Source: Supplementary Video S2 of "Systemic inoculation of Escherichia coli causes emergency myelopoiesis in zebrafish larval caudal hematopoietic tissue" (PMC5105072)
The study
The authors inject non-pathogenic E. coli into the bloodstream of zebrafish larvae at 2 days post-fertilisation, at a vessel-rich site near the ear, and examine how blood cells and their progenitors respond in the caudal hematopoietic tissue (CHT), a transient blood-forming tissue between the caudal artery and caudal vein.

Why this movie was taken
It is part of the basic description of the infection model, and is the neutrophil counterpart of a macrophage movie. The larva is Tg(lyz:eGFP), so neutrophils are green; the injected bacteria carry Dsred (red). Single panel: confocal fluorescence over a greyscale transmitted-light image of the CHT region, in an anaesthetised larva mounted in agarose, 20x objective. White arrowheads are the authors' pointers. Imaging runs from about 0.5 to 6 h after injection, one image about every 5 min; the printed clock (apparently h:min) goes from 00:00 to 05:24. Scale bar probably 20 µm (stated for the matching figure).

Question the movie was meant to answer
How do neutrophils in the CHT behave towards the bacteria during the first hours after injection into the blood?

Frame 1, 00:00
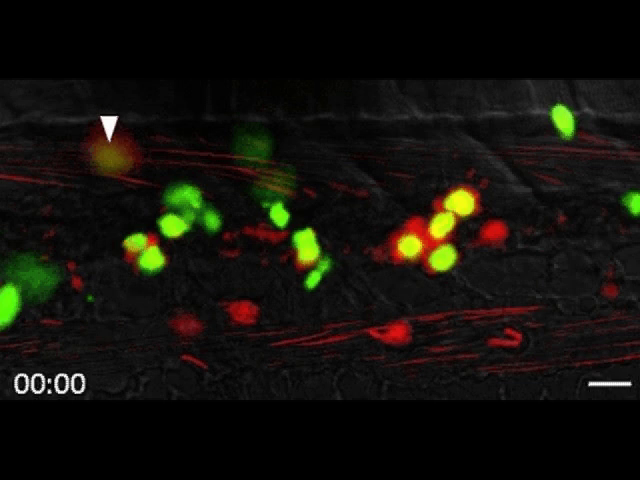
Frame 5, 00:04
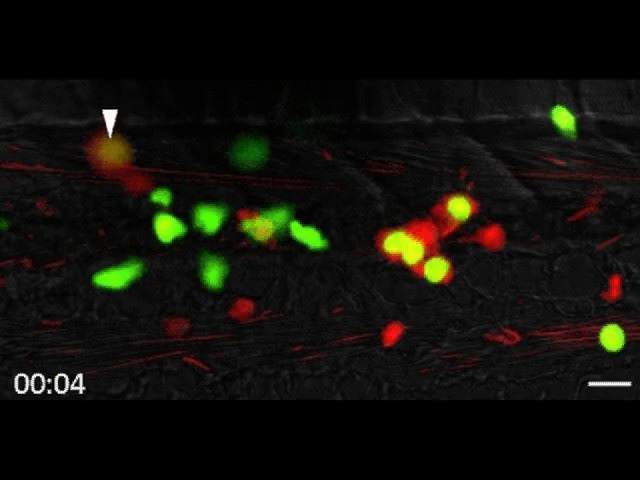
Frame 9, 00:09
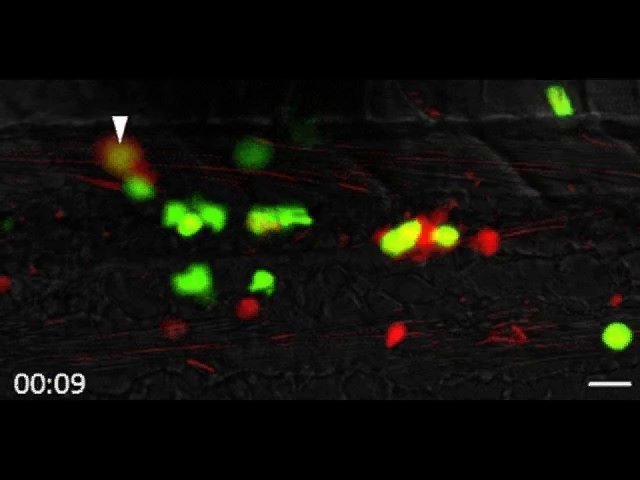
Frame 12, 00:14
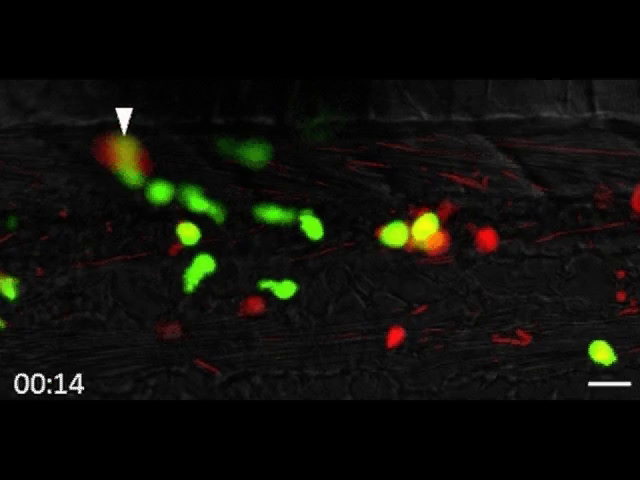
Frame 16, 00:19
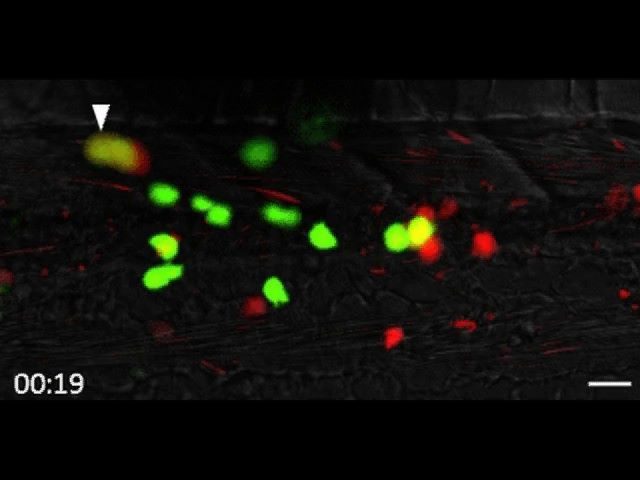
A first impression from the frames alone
Dsred and eGFP swap places: a Dsred halo outside the neutrophil signal becomes a Dsred core inside an eGFP rim. From 00:00 to about 00:34 the arrowed signal has Dsred spreading beyond the eGFP. At 01:19 the lower lobe still shows a Dsred rim around an eGFP-rich centre. By 01:34 to 01:54 the arrowed cell shows the reverse, a Dsred core within an eGFP rim, and keeps that arrangement for most of the remaining movie. The notes use the later core as evidence of uptake but do not treat the inversion as a process. It could be a slow change from surface-bound bacteria to internal, compacted phagosomes over about an hour. It could also be neutrophils separating from a larger loaded cell that had wrapped or held them. Early defocus could enlarge the Dsred halo, so this needs checking.

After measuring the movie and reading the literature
Second neutrophil joins a bacteria-laden neutrophil
In the one arrowed group that could be followed, most of the red bacterial signal outside the green neutrophil disappears from view when a second neutrophil moves onto the same red mass, and the later red centre becomes visible as the cells come into focus.

What cannot be tested comes first. There are no z-planes, no membrane marker and no macrophage marker, so this movie cannot say whether red bacteria lie on, in or beside a neutrophil. The arrowed group is one case.

Both patterns the first reader saw are in the pixels. In the first ten minutes red covers about 1400-1600 pixels and the green neutrophil within it about 650. From about 01:34 red lies in the middle with green around it, though the contrast varies later. The authors report the same sequence and read it as surface gathering followed by engulfment (Fig. 1E). It is not new.

A continuous inward move of red is not what happens at the step where the halo drops. At 00:09 a bright green cell touches the red mass; at 00:14 it is stretched into it; at 00:19 there are two double-coloured lobes. The green of the two cells adds up: 62k plus 79k before, 147k after. Green therefore doubles by arrival rather than by focus. Red does not contract, but rises about 18-20%. Fig. 1E skips this step. About half of the red-only area remains afterwards, as a lump or crescent, and its later loss could be real uptake.

The core appears as the cells sharpen between 01:24 and 01:39, and a late cell blurred to the earlier sharpness resembles the cell at 01:14. The correlation in that window is weak (p = 0.07). Blur alone cannot make the early halo.

Other cells give a mixed answer. A red collar is present in 15 of 31 early sightings of double-positive cells in this movie, and 2 of 29 in the macrophage movie. This goes against my earlier view that the order is the same in macrophages, and agrees with the authors that neutrophils look different. It would also be expected if unlabelled loaded macrophages lie beside neutrophils here but are green in S1. One cluster supports this: red-only bodies remain with the green cells elsewhere. Cores occur in 5 of 31 early and 11 of 48 later sightings, so no general inversion is shown.

I put 0.55 on arrival plus refocus explaining most of the swap in this group, and 0.25 on surface gathering. Neutrophils taking up dying loaded macrophages is known for Shigella (PMC3764221). What may be left as new is one second neutrophil joining a loaded one; that they divide a shared load is untested.

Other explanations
A. Bacteria gathered on the neutrophil surface, then engulfed (authors). For: a collar on many neutrophils early (15 of 31 sightings) and gone later (0 of 2 at frame 54; low afterwards); far rarer on macrophages in S1 (2 of 29), which agrees with the authors that the two differ; about half of the arrowed halo is left after the second cell arrives. Against: uneven; cores already in some early cells; no surface marker. About 0.25 for the arrowed group, and not excluded for others. B. Blur only. For: arrowed object is blurred early. Against: equal blur of late cells gives red 11.1 and green 11.8 px, never a halo; a halo needs about 13 px red with 7 px green blur and then red peaks near 50, not 91. As sole cause of the halo about 0.05; likely for core timing. C. Red belongs to separate loaded cells beside neutrophils. For: four green cells sit in a red mass at 00:00 and red-only bodies remain by 00:44-00:54 with green elsewhere (1 of 1 cluster); would also explain why S1 lacks collars, since macrophages there are green. Against for the arrowed group: red stays with it for hours. About 0.15, overlaps with the best explanation. D. Bleed-through: green-only cells have red/green about 0.25-0.4, cannot make red wider than green.

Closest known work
PMC5105072 (opened): same halo-then-uptake observation; no measurement and no second neutrophil in passages read. PMC3764221 (opened): in zebrafish, neutrophils engulf dying Shigella-loaded macrophages, and few blood-borne bacteria meet neutrophils early; same kind of clearance, but the loaded cell and its death are shown there and only inferred here. PMC6746390 (opened, passages): fungal spores pass from neutrophil to macrophage; opposite direction. PMC12444860 and PMC5577445 (search abstracts only): neutrophil phagosomes, E. coli defence. Left as possibly new: one case of a second neutrophil joining a loaded one, both then red-positive.

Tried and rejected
Dropped from my first version: that S1 shows the same order and so the sequence is not special to neutrophils; the whole-field count (2 of 29 against 15 of 31) goes against it. Also narrowed: red "barely changes". Rejected: blur alone as cause of the halo; bleed-through. Unreliable: lobe splitting at frame 14 and touching lobes; half-width rows for frames 11, 57, 61, 79, 187. S6, S7 too late.

